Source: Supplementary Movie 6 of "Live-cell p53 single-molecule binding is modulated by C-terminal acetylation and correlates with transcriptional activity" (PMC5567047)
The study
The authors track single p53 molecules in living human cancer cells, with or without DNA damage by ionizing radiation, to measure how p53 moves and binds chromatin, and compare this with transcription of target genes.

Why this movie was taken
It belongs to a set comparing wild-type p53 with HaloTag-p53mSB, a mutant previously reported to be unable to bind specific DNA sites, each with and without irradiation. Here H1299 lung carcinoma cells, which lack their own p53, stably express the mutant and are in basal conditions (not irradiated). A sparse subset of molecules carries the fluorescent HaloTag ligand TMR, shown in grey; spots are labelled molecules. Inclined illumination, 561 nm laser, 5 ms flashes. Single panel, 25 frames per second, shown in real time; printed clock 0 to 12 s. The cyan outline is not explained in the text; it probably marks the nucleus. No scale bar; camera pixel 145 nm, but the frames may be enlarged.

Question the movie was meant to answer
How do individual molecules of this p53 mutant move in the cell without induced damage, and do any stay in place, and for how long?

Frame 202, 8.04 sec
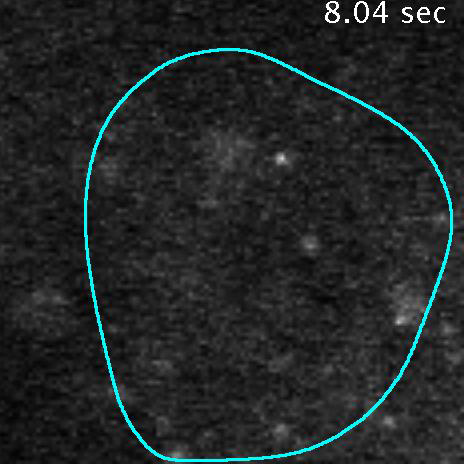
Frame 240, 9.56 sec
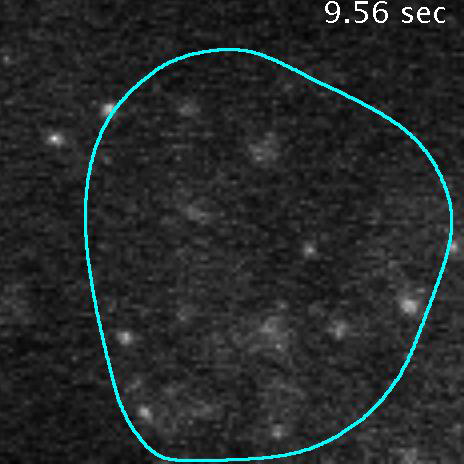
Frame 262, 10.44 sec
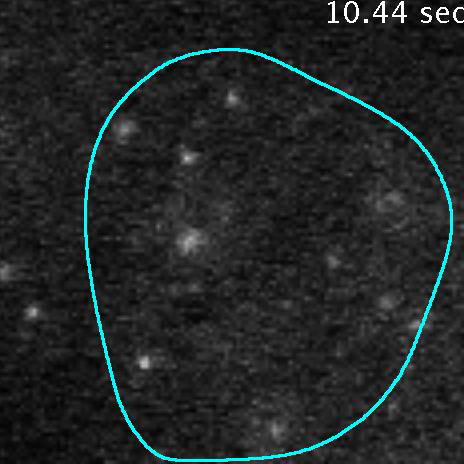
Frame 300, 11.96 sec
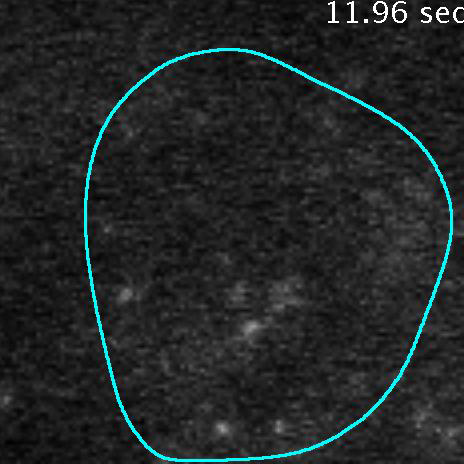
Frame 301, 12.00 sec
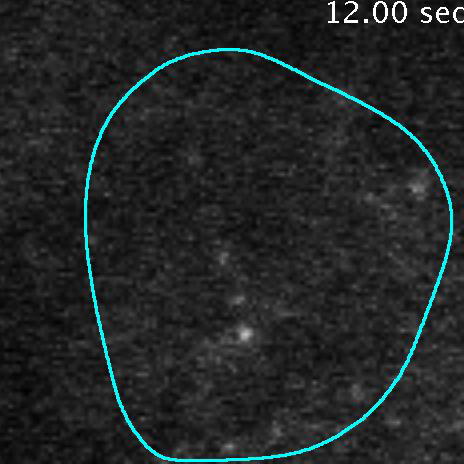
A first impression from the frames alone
One p53mSB molecule keeps moving but stays caged for about 3 s inside a p53-poor area. Seen: a compact spot moves about 4% of the nuclear width per 40 ms frame, yet stays in a patch about a tenth of the width across from 7.96 to 11.04 s. Almost no other molecule enters that area. According to the notes, its displacement stops growing after about 80 ms. This is neither free diffusion nor immobile binding, so a two-state bound/free analysis would misclassify it. Established: p53 is largely excluded from nucleoli, and nuclear bodies can retain proteins. Inference: the molecule is trapped in a nucleolar or nuclear-body compartment, or tethered to a mobile chromatin loop. Loss of site-specific DNA contacts would not prevent either.

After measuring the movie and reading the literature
A fast p53 molecule caged in a void
In one cell, a single labelled molecule, presumably a p53 mutant, kept moving about as fast as freely diffusing p53 but stayed for 3.1 seconds inside a pocket about 1.5 micrometres wide, over a dark, nucleolus-like part of the nucleus that p53 otherwise hardly enters.

A transcription factor that is not bound should roam the nucleus; one that is bound should stay put. In this movie one labelled molecule, in 1 of 4 cells searched, does neither. From frame 199 to 277 a single spot jumps by a median of 0.44 um every 40 ms, yet never goes more than 0.9 um from a fixed centre. Its mean squared displacement is 0.30 um2 after one frame, about 0.4 after two or three, then flat for 1.6 s. A stationary spot in the same movie shows 0.018 um2, so noise and drift are not the cause. No frame contains two spots, and when others passed nearby the caged one was still there: molecules were not relaying.

Simulation gives a diffusion coefficient of about 3 um2/s in a space of about 0.75 um radius. The paper's fast component, measured at 100 Hz in another cell line, is 2.89. A free molecule at that speed would have left almost at once. This one moves as if in open nucleoplasm, but walled in.

The patch lies over a rounded dark area that labelled p53 hardly enters, probably a nucleolus. That is inference: there is no marker and no depth information. The leading explanation is a nucleoplasm-like cavity of the nucleolus. The first reader's alternative, a mobile chromatin loop, fails on speed (0.014 um2/s for bound p53), although the shape of the position distribution alone does not exclude a spring. The serious rival is a vesicle or envelope invagination above or below: the authors mention ligand in lysosomes, and TMR labels some non-p53 material. Neither entry nor exit was seen, and the pocket is not visible before the molecule appears. Because the dye probably bleached, 3.1 s is a lower limit.

In three comparable movies no clean repeat was found, by a search that recovered 58 of 75 planted caged molecules. Inspected hits were stationary spots with strays, a drifting spot, and one busy patch in Movie 7; some short hits were not inspected. So the event is not common in these cells, and nothing can be said about mutant versus wild type or irradiation.

The claim that a bound/free analysis would misclassify it is only partly right: it would most likely count as fast free p53, which is right for its speed but hides its trapping (inference). The source paper plots only pooled data. The same group's later paper describes slow p53 trapped at 100-300 nm in dense chromatin, a different scale. Confined motion is a known kind; this case is real, well measured, and unidentified.

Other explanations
1) Labelled molecule, p53 or not, inside a cytoplasmic vesicle, lysosome or nuclear-envelope invagination projected over the nucleus: about 37%. FOR: no entry track; inclined light sees some depth; the authors say ligand may be kept in lysosomes; TMR gave non-specific bands in parental cells, and Supplementary Fig. 2b shows spots outside the parental nucleus. AGAINST: no nuclear molecules could be tracked in parental cells (MCF-7; not tested for H1299); free dye should be too fast to form a spot; the site coincides with the void. Not testable here.
2) PML or other nuclear body: about 7%. FOR: bounded region. AGAINST: 1.5 um is large, no enrichment, speed not reduced.
3) Tether to a mobile chromatin loop (first reader's alternative): about 3%. FOR: the position distribution does not exclude a spring; the harmonic fit scored slightly better than the sphere (kurtosis 2.66, between 2.3 and 3.0). AGAINST: relaxing within about 30 ms over 0.32 um needs D near 3 um2/s, versus 0.014 for chromatin-bound p53.
4) Relay of several molecules: under 3%. No two-spot frames, near-empty surroundings.
5) Localization noise, drift, compression: under 1%. Immobile spot in the same frames.

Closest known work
Nearest opened: PMC10575952 (passages), same group, p53 including mSB: fast p53 in DNA-poor channels, slow p53 transiently trapped at 100-300 nm in dense chromatin. Same: confinement of p53. Left as new: a free-speed molecule held in a 1.5 um pocket over a p53-poor void.
PMC7924958 (abstract opening only): Rad52 moves confined inside repair foci, confinement radius equal to focus size. Same motion class; different protein, yeast, visible focus.
PMC4095940 (abstract opening only): P-TEFb as local explorer; no closed pocket mentioned.
PMC6053083 (abstract opening only): GFP diffusion maps in nucleus and nucleolus; no trapped single molecule mentioned.
PMC2667484 (abstract opening only): p53 moves to the nucleolus after heat shock, proteasome inhibition or a drug; bulk, not basal.
PMC6879204 (opened by passages): nucleoli are voids in chromatin signal; no passage on internal cavities returned.

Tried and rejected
Container versus spring by distribution shape: undecided with 77 points. Structure of the pocket before arrival: none seen. Automatic void outline: thresholds 36-40 merged with the image border, so no void area is given. First automated search was too loose; followed-up hits had rising MSDs, small steps or busy neighbours; the nearest, Movie 4 at (232,274), rose from 0.19 to 0.52 um2 with 5 two-spot frames. It was replaced by a search checked with planted molecules and inspection of hits, which also gave 30-frame hits in the main movie: of two inspected, one was the immobile spot with strays, the other (256,85) a short, busy run. Empty a check was repeated as a check. Literature searches on nucleolar cavities and trapped single molecules gave no direct match.

